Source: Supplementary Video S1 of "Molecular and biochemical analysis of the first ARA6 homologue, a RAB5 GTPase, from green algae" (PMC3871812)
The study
The authors cloned CaARA6, an ARA6-like RAB5 GTPase (a regulator of endosomal membrane traffic), from the green alga Chara australis and studied its biochemistry and its location in cells.

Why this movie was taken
Chara could not be transfected, so CaARA6 with GFP fused to its C terminus was expressed transiently in leaf epidermal cells of tobacco (Nicotiana benthamiana) from the Arabidopsis ubiquitin-10 promoter. These are living cells without inhibitor, the reference for drug treatments. Green is CaARA6–GFP; there is one panel and no other marker. Images are from a confocal microscope, probably single optical sections. There are 17 frames and no printed clock; the paper measured velocities from series at 1.3 s intervals, but does not say that this file has that interval. Scale bar 10 µm.

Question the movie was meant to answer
Where is the CaARA6–GFP signal in untreated cells, and does its position change over time, and if so how?

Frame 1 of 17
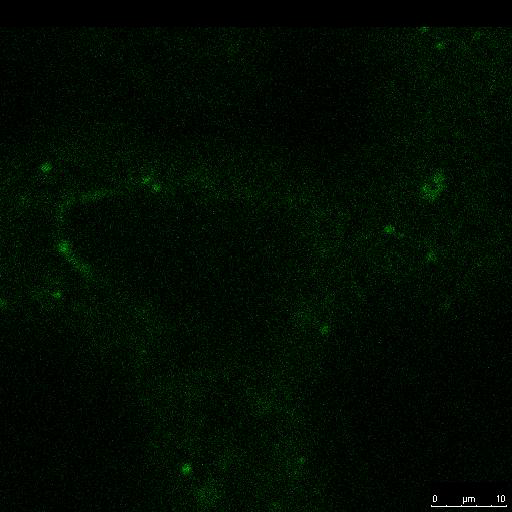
The system is the leaf epidermis of tobacco, whose cells hold a large central vacuole and press their cytoplasm into a thin layer beneath the plasma membrane. Within that layer, organelles are normally carried along actin filaments by myosin XI motors. Into it the authors have placed CaARA6–GFP, a RAB5-type GTPase from Chara. In Arabidopsis, ARA6 is anchored by N-terminal lipids rather than a C-terminal isoprenyl tail and targets a subset of endosomes (PMC5947987), cycles between GTP- and GDP-bound forms, and is also found at the plasma membrane. The movie tests whether the algal protein finds similar membranes in a higher plant and whether these move while actin is intact.

At this moment CaARA6–GFP occupies two kinds of site. About a dozen separate bodies, roughly 1 µm across, lie scattered through the cytoplasm and are probably multivesicular endosomes, single or clustered, although no second marker confirms this. A fainter, continuous curved band follows what looks like a cell margin, with a brighter body on it; this fits plasma membrane seen edge-on, but a thin strip of cytoplasm would look similar. One irregular ring, about 4 µm wide, could be grouped endosomes or label around another organelle. The weak haze may be cytosolic protein or membrane grazed by the section. A single frame cannot show which bodies are moving.

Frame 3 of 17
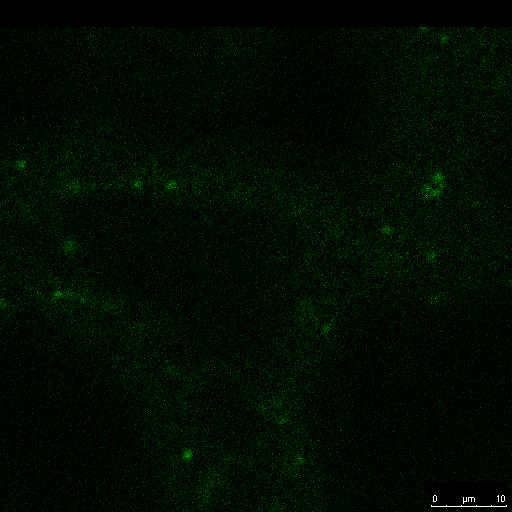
Individual CaARA6–GFP bodies travel while others in the same field stay put, so the whole cytoplasm is not drifting together. One body near the curved margin runs about 2.7 µm in one frame interval, then almost stops. The neighbouring pair separates in opposite directions, its gap growing from about 1.7 to 4.6 µm, and a body deeper in the field rests, then jumps nearly 2 µm. At least four others barely move. These runs and pauses fit endosomes hauled intermittently by myosin along actin, though neither is labelled; at 1.3 s per frame, the fastest step would be about 2 µm/s.

The curved band has largely vanished, the body on it stays nearly in place but dims by about half, and a new streak extends from a stationary body below. My plasma membrane reading now looks unlikely: a cytoplasmic strand or sheet against the vacuole that shifted, partly out of the optical section, is more probable. The ring stays in place but resolves into several lobes, favouring clustered endosomes.

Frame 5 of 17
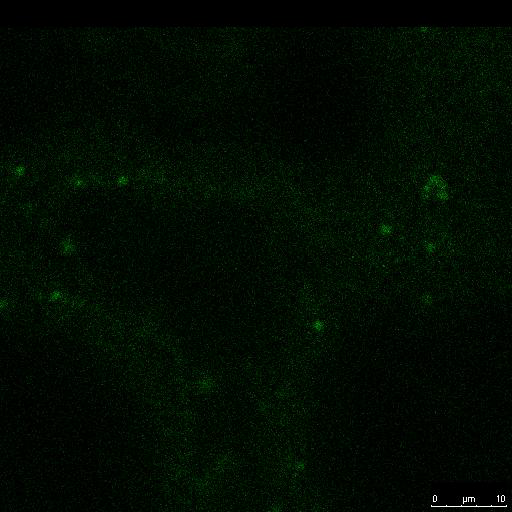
CaARA6–GFP bodies continue to move individually, and some appear to speed up while neighbours stay anchored. The pair along the upper cytoplasmic margin, last seen separating in opposite directions, now appears to travel the same way: steps of about 1–2 µm, then about 4.5 and 6.5 µm. Such bursts would suit myosin-driven runs on a shared actin bundle or fast streaming. The identities are uncertain, because a faint body already lay near where the leading one ends up.

In the lower cytoplasm, one bright body vanishes and a dimmer one appears about 7 µm away, then advances another 2.4 µm; this could be one fast run, or one endosome leaving the optical section as another enters. Several others creep by 1 µm or less, perhaps tethered or between motor engagements.

The ring stays in place, but its lobes rearrange from an open cluster to a closed ring to an arch, consistent with endosomes jostling within a cluster or around an unlabelled organelle. The streak beside the stationary body fades into haze, supporting shifting cytoplasm rather than fixed membrane.

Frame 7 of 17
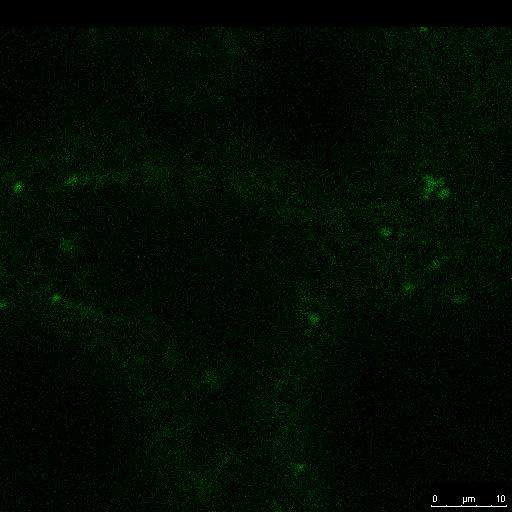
CaARA6–GFP bodies keep moving independently, now in different directions close together, which suits transport on separate actin tracks better than bulk flow. Near the lobed cluster, one body creeps 0.6 µm and then steps about 2.4 µm. A newly visible one covers roughly 3.7 µm along a differently angled path, and a third moves more slowly another way. Between them and the cluster, a fourth stays put, probably tethered.

On the upper margin, one body runs about 5 µm toward its slower neighbour, narrowing their gap from about 6 to 2 µm; then only one elongated spot with a faint tail remains. RAB5 proteins promote endosome tethering and fusion in other cells, but overlap, or one body leaving the optical section, is equally possible here.

The cluster opens from an arch into a branched piece and a rounded body while keeping its place. This favours loosely held endosomes and weakens the idea of label coating one stable round organelle.

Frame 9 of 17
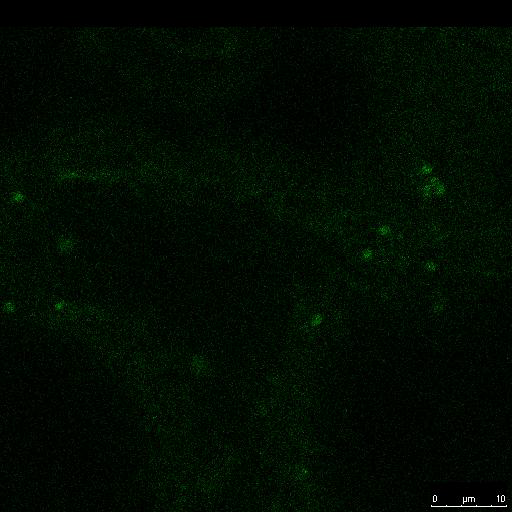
The CaARA6–GFP cluster now appears to shed a member: its lobes first close up into an inverted V, then a single body stands about 2.5 µm from a smaller ring. This supports loosely held endosomes, although a body arriving from another focal plane would look similar.

Nearby bodies again run and stall separately. One seems to jump about 5.5 µm, then only 2 µm on a changed heading, perhaps switching actin tracks, though its identity across the jump is uncertain. Another runs roughly 3 µm and stops, while two neighbours barely move, so tethered and motor-driven states coexist within a few micrometres. Elsewhere, several bodies creep about 1 µm while a diffuse one speeds up from roughly 1 to 2 µm per frame, heading another way.

On the upper margin, the elongated body stays nearly in place, then fades into a thin streak. It probably left the section, so my earlier suggestion of possible fusion gains no support.

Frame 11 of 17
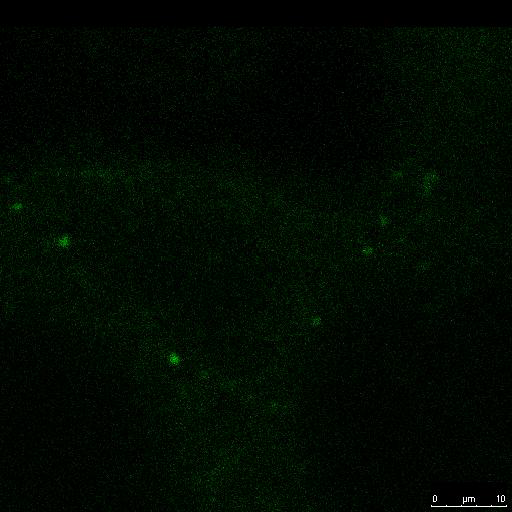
The imaged layer itself changes now: across one to two frames the faint haze dims in some regions and brightens in others over the whole field, adjoining areas included, without sideways drift, so the optical section has probably moved to another depth in the tissue. Many bodies therefore fade together while one stationary body roughly triples in brightness, which says little about CaARA6 leaving or joining membranes.

Within that limit, the lobed cluster still appears to lose a member. The CaARA6–GFP body beside it last time moves about 2.4 µm and then 1.5 µm on nearly the same heading, opening the gap from roughly 2.6 to more than 4 µm. The remaining lobes draw into one elongated patch that barely shifts, although a new depth could also alter its outline. Two steps on one course fit loosely held endosomes, one perhaps captured by a motor, better than a chance arrival from another depth.

Elsewhere the bodies followed move more slowly. Two creep about 0.6 µm per frame or less, one nearby stays fixed while dimming, and another rests before stepping 1.4 µm. In the lower cytoplasm a bright body appears 2.6 µm from a diffuse one. It could be that endosome reversing and entering focus, or a newcomer, since a dimmer spot also lies ahead.

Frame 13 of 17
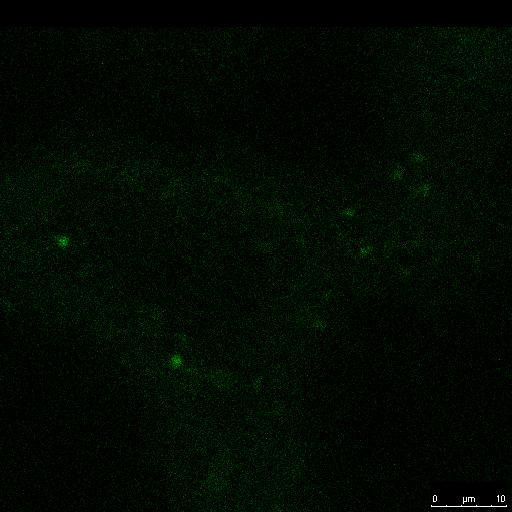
The lobed cluster loosens further, now clearly made of at least two separable CaARA6–GFP bodies. Its elongated patch first resolves into two lobes about 2 µm apart, then one moves off nearly 2 µm while the other shifts only 0.6 µm, widening the gap to roughly 4 µm. The member shed earlier has meanwhile stopped, so its departure was a short run followed by a pause. This fits endosomes held loosely together and captured by motors one at a time.

Nearby, one body creeps about 0.6 µm and then apparently jumps 5 µm, if the body that appears is the same one. Its neighbour a few micrometres away hardly moves, again arguing against bulk streaming. The two brightest bodies, elsewhere in the cytoplasm, also stay essentially fixed, perhaps tethered, while another creeps 1 µm toward the edge of the imaged area and is then lost, probably by leaving it. Faint label beside the lower stationary body keeps changing shape, as expected for shifting cytoplasm.

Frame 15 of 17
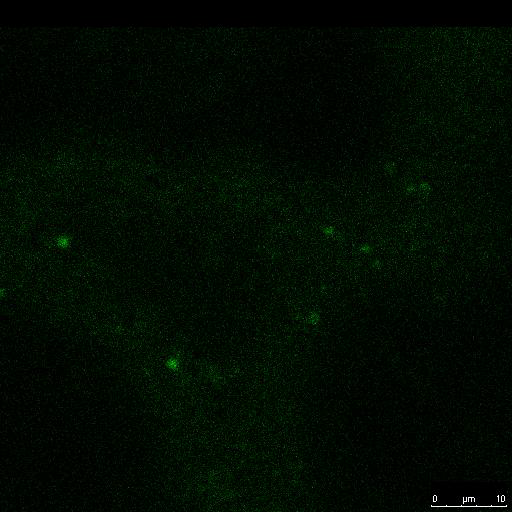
The loosened group rearranges again, but whether it regroups is unclear. Of its three CaARA6–GFP bodies in frame 13, the one next to the last shed member vanishes, and a body appears about 2 µm from the member that stays fixed, then remains there. One endosome could have run about 4.4 µm back to its neighbour. Equally, the shed member could have made that move, about 2.6 µm, while the other took its place, or one body left focus as another entered. The outermost body then steps about 1.3 µm farther away, so the group as a whole does not tighten; closeness returns for only two bodies.

The clearest run is nearby: a body moves about 3.3 µm in the first interval, then only 0.4 µm, while its neighbour scarcely shifts. At 1.3 s per frame, that is roughly 2.5 µm/s, within reach of myosin XI-dependent transport in this species, where one myosin-linked compartment averages about 3 µm/s (PMC4591342). Deeper in the field, another creeps less than 1 µm per frame.

One of the two brightest bodies remains fixed; the other drifts about 0.6 µm, so its tether, if it has one, allows some slack. The faint cytoplasmic label beside it retracts, consistent with a shifting strand.

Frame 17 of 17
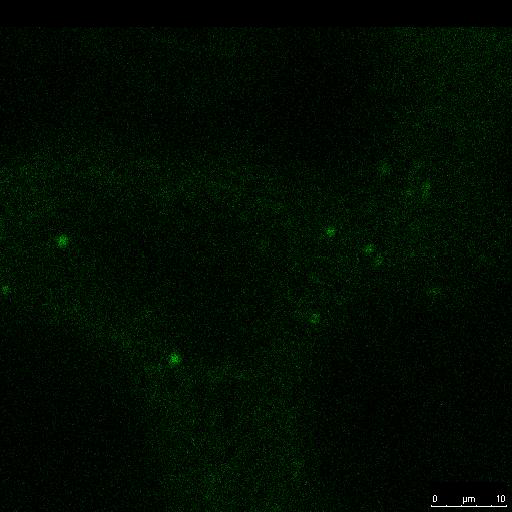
Transport is quiet over the last two intervals. Every CaARA6–GFP body I can follow shifts about 0.7 µm or less per frame, with no run like the earlier 3 µm step. This need not mean that the cell has slowed: the section has shown a different depth since about frame 11, where few bodies are in view and the two brightest hardly move, so it may simply sample less active cytoplasm. One of those two stays fixed, while the other makes two short steps of about 0.4–0.6 µm, as a loosely tethered endosome might. Two neighbouring bodies draw only slightly closer, from roughly 2.5 to 2.1 µm, without merging. In another close pair, one fades and the other elongates, which could be a second endosome beside it or a tilt in depth. A diffuse body becomes clearer almost in place, probably by entering focus.

Faint label beside the lower bright body spreads again into a shallow arc, so its earlier retraction was temporary, as expected of shifting cytoplasm.

Overall, CaARA6–GFP mainly marks discrete, probably endosomal bodies that alternate between runs and pauses. Dependence on actin remains inferred here; the cytochalasin D movie is the test.

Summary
In tobacco epidermal cells, CaARA6–GFP sits mainly on scattered bodies roughly 1 µm across, probably multivesicular endosomes, within the thin cytoplasm around the vacuole. In this species, organelle movement depends on myosin XI (PMC4591342), which runs along actin; neither is labelled here. The series has no clock; at 1.3 s per frame it would last about 21 s.

In frames 1–3 (0–3 s), some bodies ran about 2–3 µm per frame while neighbours stayed still, and a faint curved band largely vanished, suggesting shifting cytoplasm. In frames 4–9 (4–10 s), runs reached apparent steps of 5 µm or more, though identities across the longest are uncertain, and headings differed between close neighbours. A lobed cluster probably shed a body by frame 9 and loosened by frame 13 (16 s); whether two bodies then came back together by frame 15 (18 s) is unclear. Between frames 9 and 11 (10–13 s) the haze changed over the whole field and many bodies dimmed at once, so the section probably moved to another depth. One clear 3.3 µm step came between frames 13 and 14, about 2.5 µm/s. By frames 16–17 (20–21 s), every body I could follow moved about 0.7 µm or less per frame, perhaps because this depth holds less active cytoplasm.

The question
CaARA6–GFP lies mainly on discrete bodies in the cytoplasm, with weak diffuse or strand-like label, and its position changes over time. Individual bodies alternate between runs and pauses, in different directions, while others hold their place. The movie answers clearly that the signal is punctate and mobile (frames 1, 3, 7 and 14), and frames 16–17 show mostly pausing. The early and late parts probably show different depths, so the slowing cannot be read as a change in the cell. It answers only partly where the protein is: without markers, endosomal identity is inferred and plasma membrane label can be neither shown nor excluded. Velocities depend on an unconfirmed interval, and long jumps may be misidentified; steps of 5–6.5 µm would mean 4–5 µm/s, above the average of about 3 µm/s for a fast myosin-linked compartment in this species (PMC4591342). Dependence on actin is not tested here. In the cytochalasin D movie, from another cell, most punctate signal stays in place (about 70% after four frames, against about a quarter in frames 1–9 here). That is the expected direction, but frames 11–17 here are nearly as static and the intervals may differ.

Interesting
First, the lobed ring, about 4 µm wide, came apart into separate bodies (frames 1–13). It may be endosomes held loosely by RAB5-dependent tethers, or gathered around an unlabelled organelle. I am fairly confident it separates, since a member left before the depth change and the lobes parted again after it, but unsure why. Faster z-stacks with organelle markers, and GTP- or GDP-locked CaARA6, would test this.

Second, one body beside the vacuole stayed within about 1 µm from frame 1 to 17 while others ran, dimming in frames 3–9 and brightening with the depth change. It may be tethered, perhaps at an endoplasmic reticulum contact, or simply off an actin track. The persistence is fairly secure, the cause a guess. Imaging with actin and ER markers, or in myosin XI-inhibited cells, could distinguish these.

Third, no stable, sharp cell outline appeared, although Arabidopsis ARA6 also labels plasma membrane. The algal protein may be recruited there poorly, or this section may miss it: the cytochalasin D movie does show narrow, lasting labelled margins, which could be membrane or thin cytoplasm. I therefore favour the section, with low confidence. FM4-64 co-imaging, with Arabidopsis ARA6–GFP alongside, would test it.

